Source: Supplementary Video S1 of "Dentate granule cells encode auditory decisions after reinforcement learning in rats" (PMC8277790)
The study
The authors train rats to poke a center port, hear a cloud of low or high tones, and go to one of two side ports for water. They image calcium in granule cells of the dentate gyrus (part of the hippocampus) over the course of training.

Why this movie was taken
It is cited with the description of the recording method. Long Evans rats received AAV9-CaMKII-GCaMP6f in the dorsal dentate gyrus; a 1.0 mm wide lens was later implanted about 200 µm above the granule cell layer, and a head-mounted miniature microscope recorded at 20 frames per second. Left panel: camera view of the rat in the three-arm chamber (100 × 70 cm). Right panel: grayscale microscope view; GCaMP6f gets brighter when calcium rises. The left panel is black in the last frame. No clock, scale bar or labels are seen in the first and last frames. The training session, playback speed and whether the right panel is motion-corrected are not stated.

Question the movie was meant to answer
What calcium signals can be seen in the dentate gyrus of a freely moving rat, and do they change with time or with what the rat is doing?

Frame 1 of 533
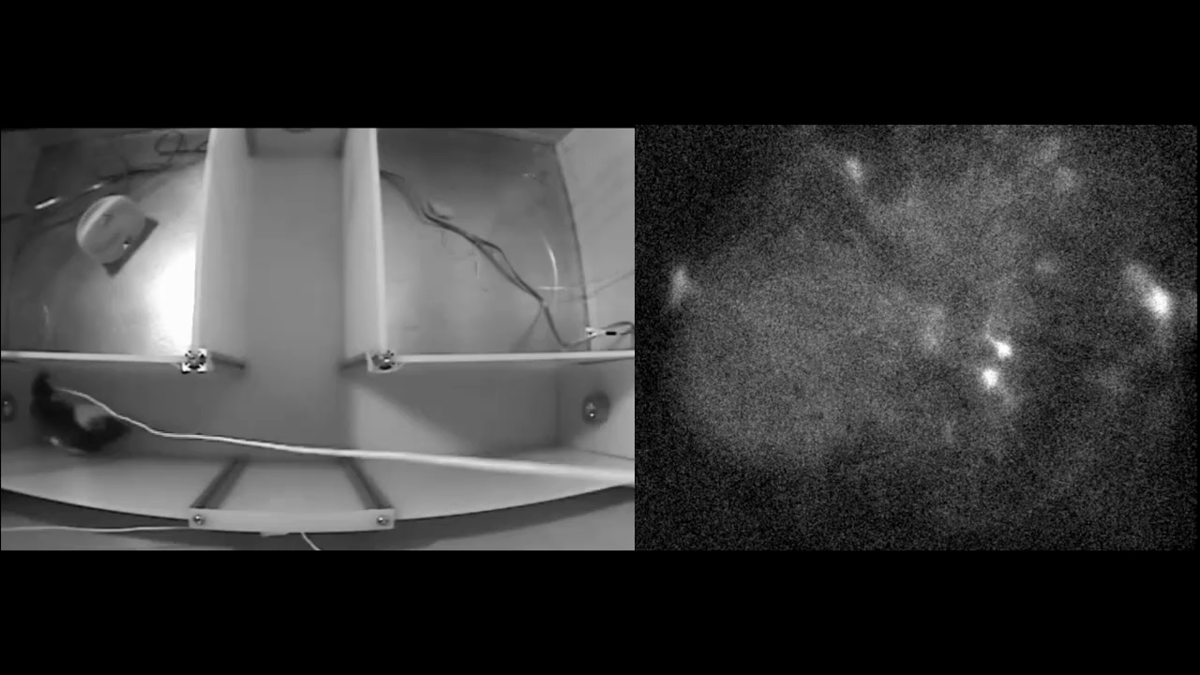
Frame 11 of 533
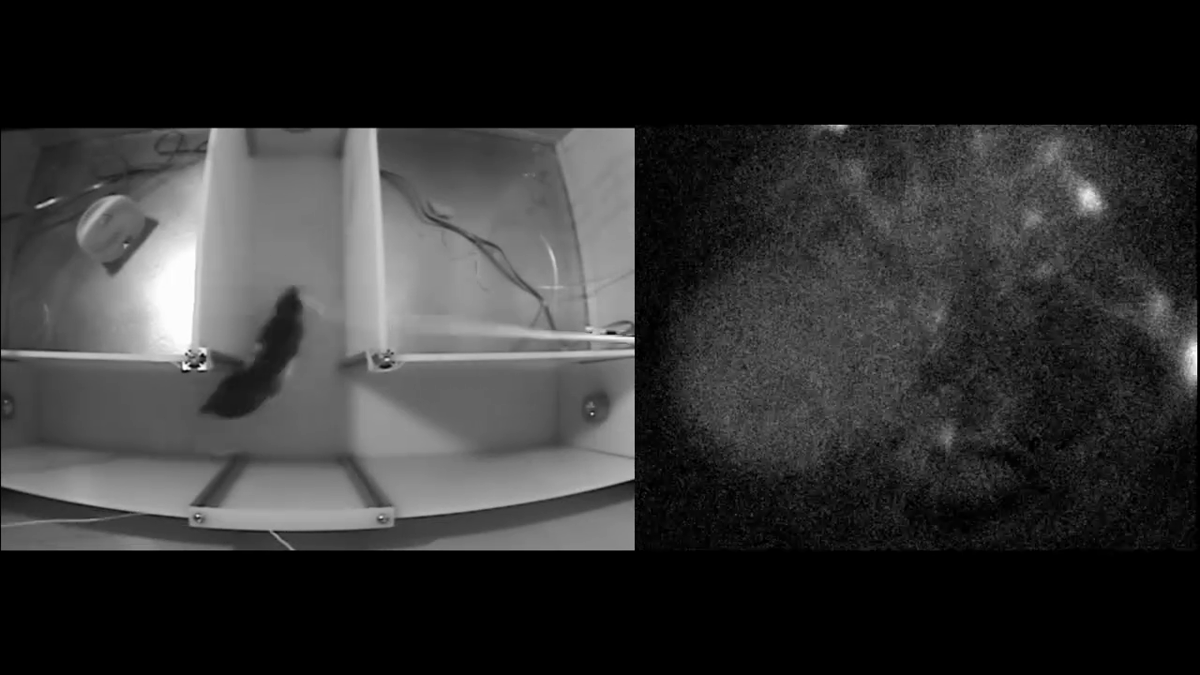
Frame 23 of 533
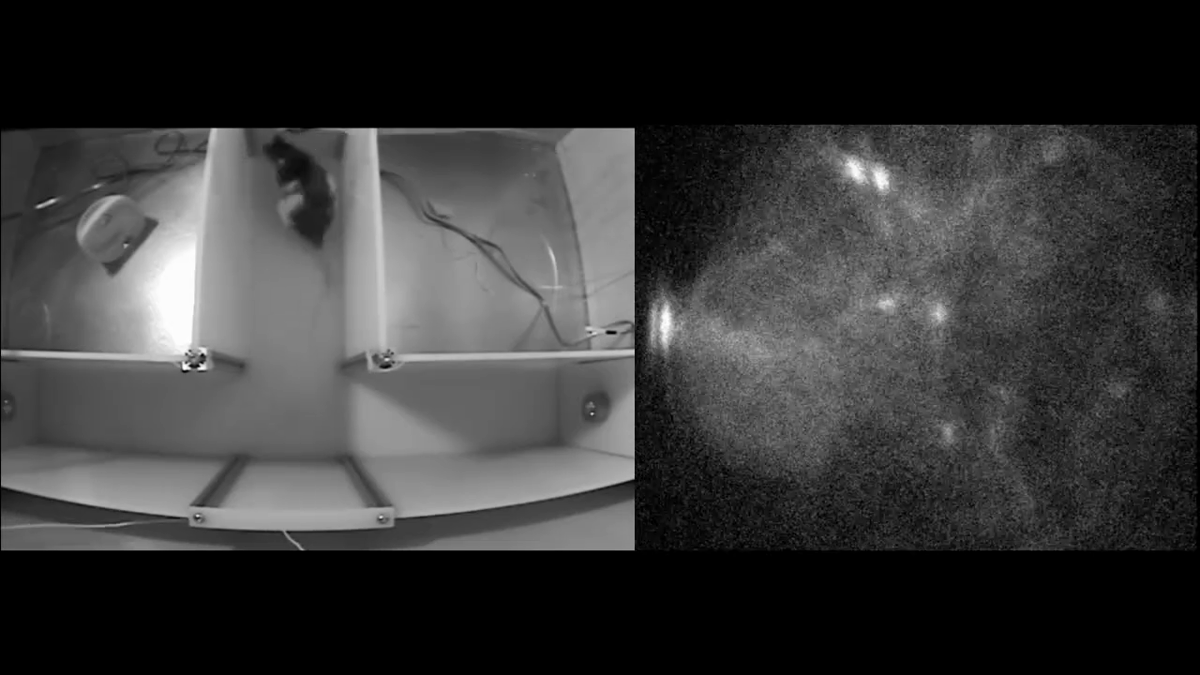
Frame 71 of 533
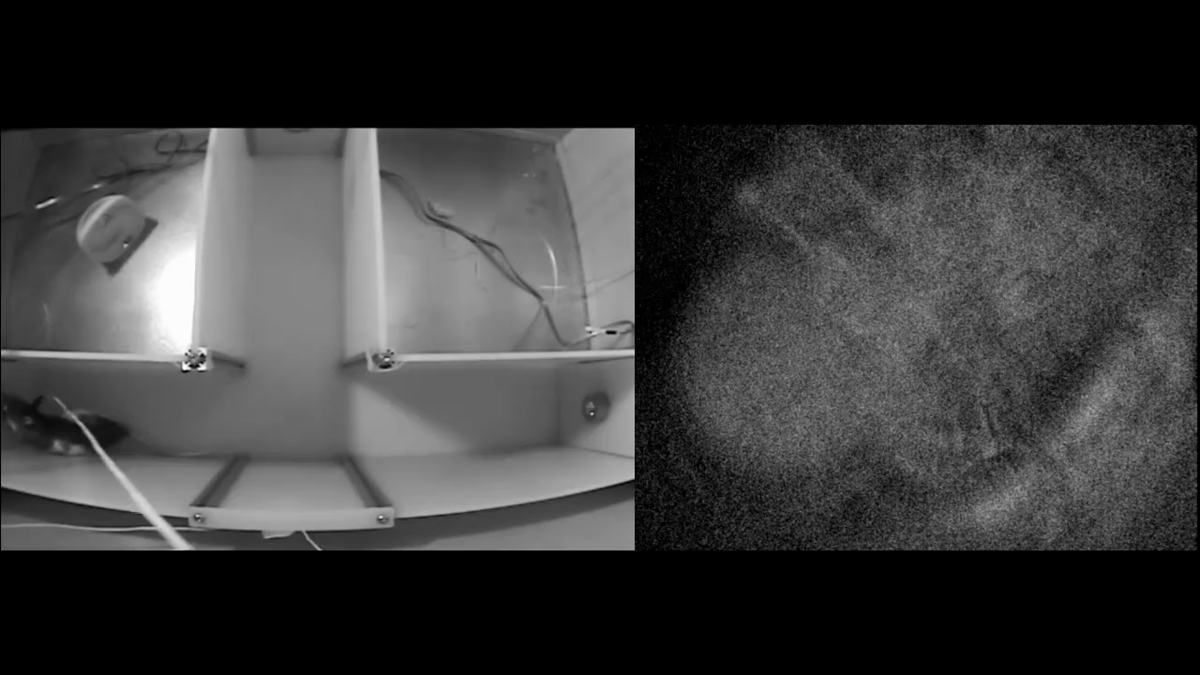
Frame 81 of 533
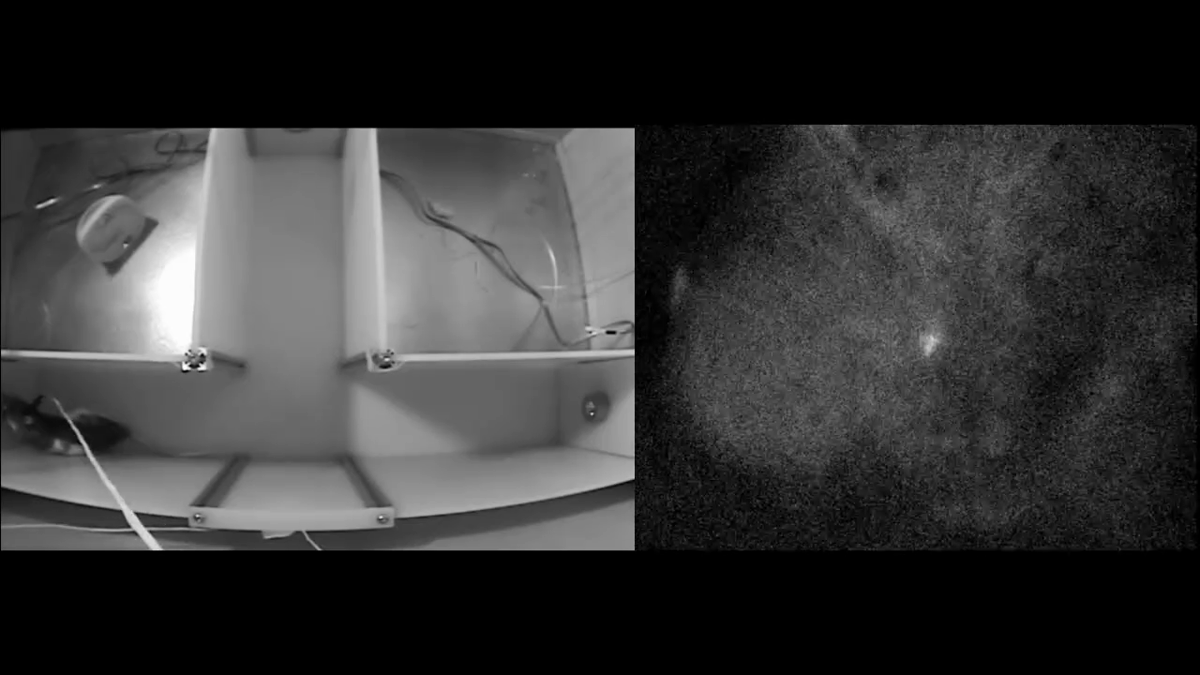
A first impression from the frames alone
Widely separated dentate cells fire in a repeated order with fixed lags that do not stretch when the gap between passes changes. Seen in frames: the multipolar soma leads the tapering-process cell by about 10 to 12 frames (near 77, 149, 229, 441, 477 before 87, 161, 239, 452, 488). The opposite edge cell follows by 12 to 13 frames in six passes, and the kinked process often by 12 to 15. These lags hold while gaps between passes range from 36 to 88 frames. They also hold during stops in both arms, turns and runs. Activity jumps between margins and centre, so a smooth spreading wave is unlikely. Established knowledge: granule cells are known for sparse, often place- or cue-related firing. Inference: a rigid chain with a variable start fits a triggered or internally generated sequence better than a place code or a clock that stretches with the trial.

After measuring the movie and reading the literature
Dentate cells repeat one fixed, seconds-long firing chain
In one rat, 16 of 31 light sources in the imaged dentate field lit up in a repeatable order with nearly fixed delays, in most of eight successive passes, while the rat was standing at a port, turning or running.

What cannot be tested comes first. The movie shows one rat for roughly 107 s (if one frame is 0.2 s), with no rest session, control animal, licks or reward times. The cause of the pattern is therefore open; the pattern itself is not.

Of 31 sources in the calcium panel, 16 fire at a consistent delay in at least four of eight passes; 15 do not. A multipolar soma leads in five passes. A right-edge cell follows in all eight, about 10 frames after the soma, then top cells, an opposite edge cell and a kinked process. Lags usually scatter by 1-2 frames, though about one held-out onset in five misses by more. Thirty of 179 distant pairs share a tight lag at least five times; shuffles gave at most 13, and jitter that keeps the bursts at most 5. A source-free template built from other passes finds seven of seven passes tested, and the time-reversed match is weak.

The chain barely stretches. Gaps vary from 35 to 91 frames while slopes stay between 0.94 and 1.05. A weak but nominally significant trend remains, about 12% of proportional. No wave through the tissue, repeated footage or large in-plane motion was found.

Place does not set these onsets: one cell fires at the centre arm, mid-run and at both ports. The trial does matter. Exactly one pass falls in five of six intervals between centre-port visits, and two in the sixth, both starting in one left-port stay. Start times after port arrival still vary from 6 to 48 frames. The fair reading is a loosely trial-linked start and a progression tied to elapsed time. 'Internally generated' goes beyond the evidence.

Two endings appeared: six passes end one way, and the consecutive passes at 230 and 278 another. This was noticed after the fact.

Abnormal activity remains a real rival. Known AAV microwaves spread as fronts and spared dentate, and GCaMP6f in mouse dentate rarely gave seizures, but there is no EEG here. Most sources measure 27-44 um, large for granule cells even with blur, so cell type is open.

The paper plots trial-averaged sequences on normalised time or place. Figs 5-6 and several supplementary pages were not opened. The nearest opened result is entorhinal sequences independent of position. What is left as new is the fixed-delay chain in a dentate recording. The full recordings, aligned to licks and reward and including off-task sessions, would decide.

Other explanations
1. Sequence locked to unseen task events or actions (reward, licking, consumption, head movement), about 22%. For: one pass per trial interval in 5 of 6; 6 of 8 start in a side port (the pass at 0 starts before the movie). Against: start relative to arrival varies by about 40 frames; two passes in one stay; one starts at the centre port. Test not possible here: lick and reward times.

2. Abnormal recurrent activity from indicator expression, lens damage or injury, about 18%. For: stereotyped, strong recurrent firing in bright, large sources. Against: AAV microwaves spread as confined slow fronts (5-25 um/s) and were not seen in dentate, and no front was found here; AAV9-CaMKII-GCaMP6f in mouse dentate gave almost no seizures. Test not possible here: EEG or low-expression control.

3. Place, cue or trial-phase code as the sole cause, about 3%. Against: core cells fire at several positions and start times vary. No occupancy-corrected spatial information was computed.

4. Artefact (focus sweep, motion, crosstalk, repeated footage), about 1%. Against: slow decay after fast rise, in-plane shifts mostly under 2 px, independent noise, no time-reversed match. Focus was not measured directly; some neighbouring sources mix.

5. Clock stretching in proportion to the interval, about 1%: slopes oppose it, with a weak residual trend.

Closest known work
Nearest opened: PMC10781645 (passages): entorhinal oscillatory sequences that span running and immobility and do not map position. Same: ordered chain not set by place. Differs: region, mouse, tens of seconds to minutes, near-continuous cycling, hundreds of cells. It says CA1 sequences (Villette 2015, Pastalkova 2008) are more coupled to behaviour and running distance; those originals were not opened (PMC2570043 unavailable).

PMC8277790 (source, opened): same preparation; sequences tied to trial type and normalised time or place.

PMC7987346 (passages): dentate granule cells in synchronous events during immobility; co-activation, not a seconds-long order.

PMC11265795 (passages): AAV calcium microwaves in CA1/CA3, not dentate; spreading fronts.

PMC10998915 (passages): GCaMP6s, not GCaMP6f, in mouse dentate causes seizures.

PMC3689151 (search abstract only): repeating CA3 slice sequences at millisecond precision.

Left as new: a fixed-delay chain of several seconds in a dentate recording, not pinned to position, with two endings, in one rat.

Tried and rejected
Travelling wave: not found, but no synthetic wave was run as a positive control. Diffuse regional signal: regions peak at different lags, no clear front. Repeated footage: none. Proportional stretching: rejected, with a weak residual trend. Fixed delay from port arrival or departure: rejected; a looser one-per-trial link was not rejected. Place code for core cells: judged by positions at each event, not by spatial information. A check failed on a script error and was rerun as a check. Duplicate kinked-process sources were left out of the pair test and checked in a check. Anchors, pass windows and the 6-versus-2 ending split were defined after seeing the traces; the split has no independent test.

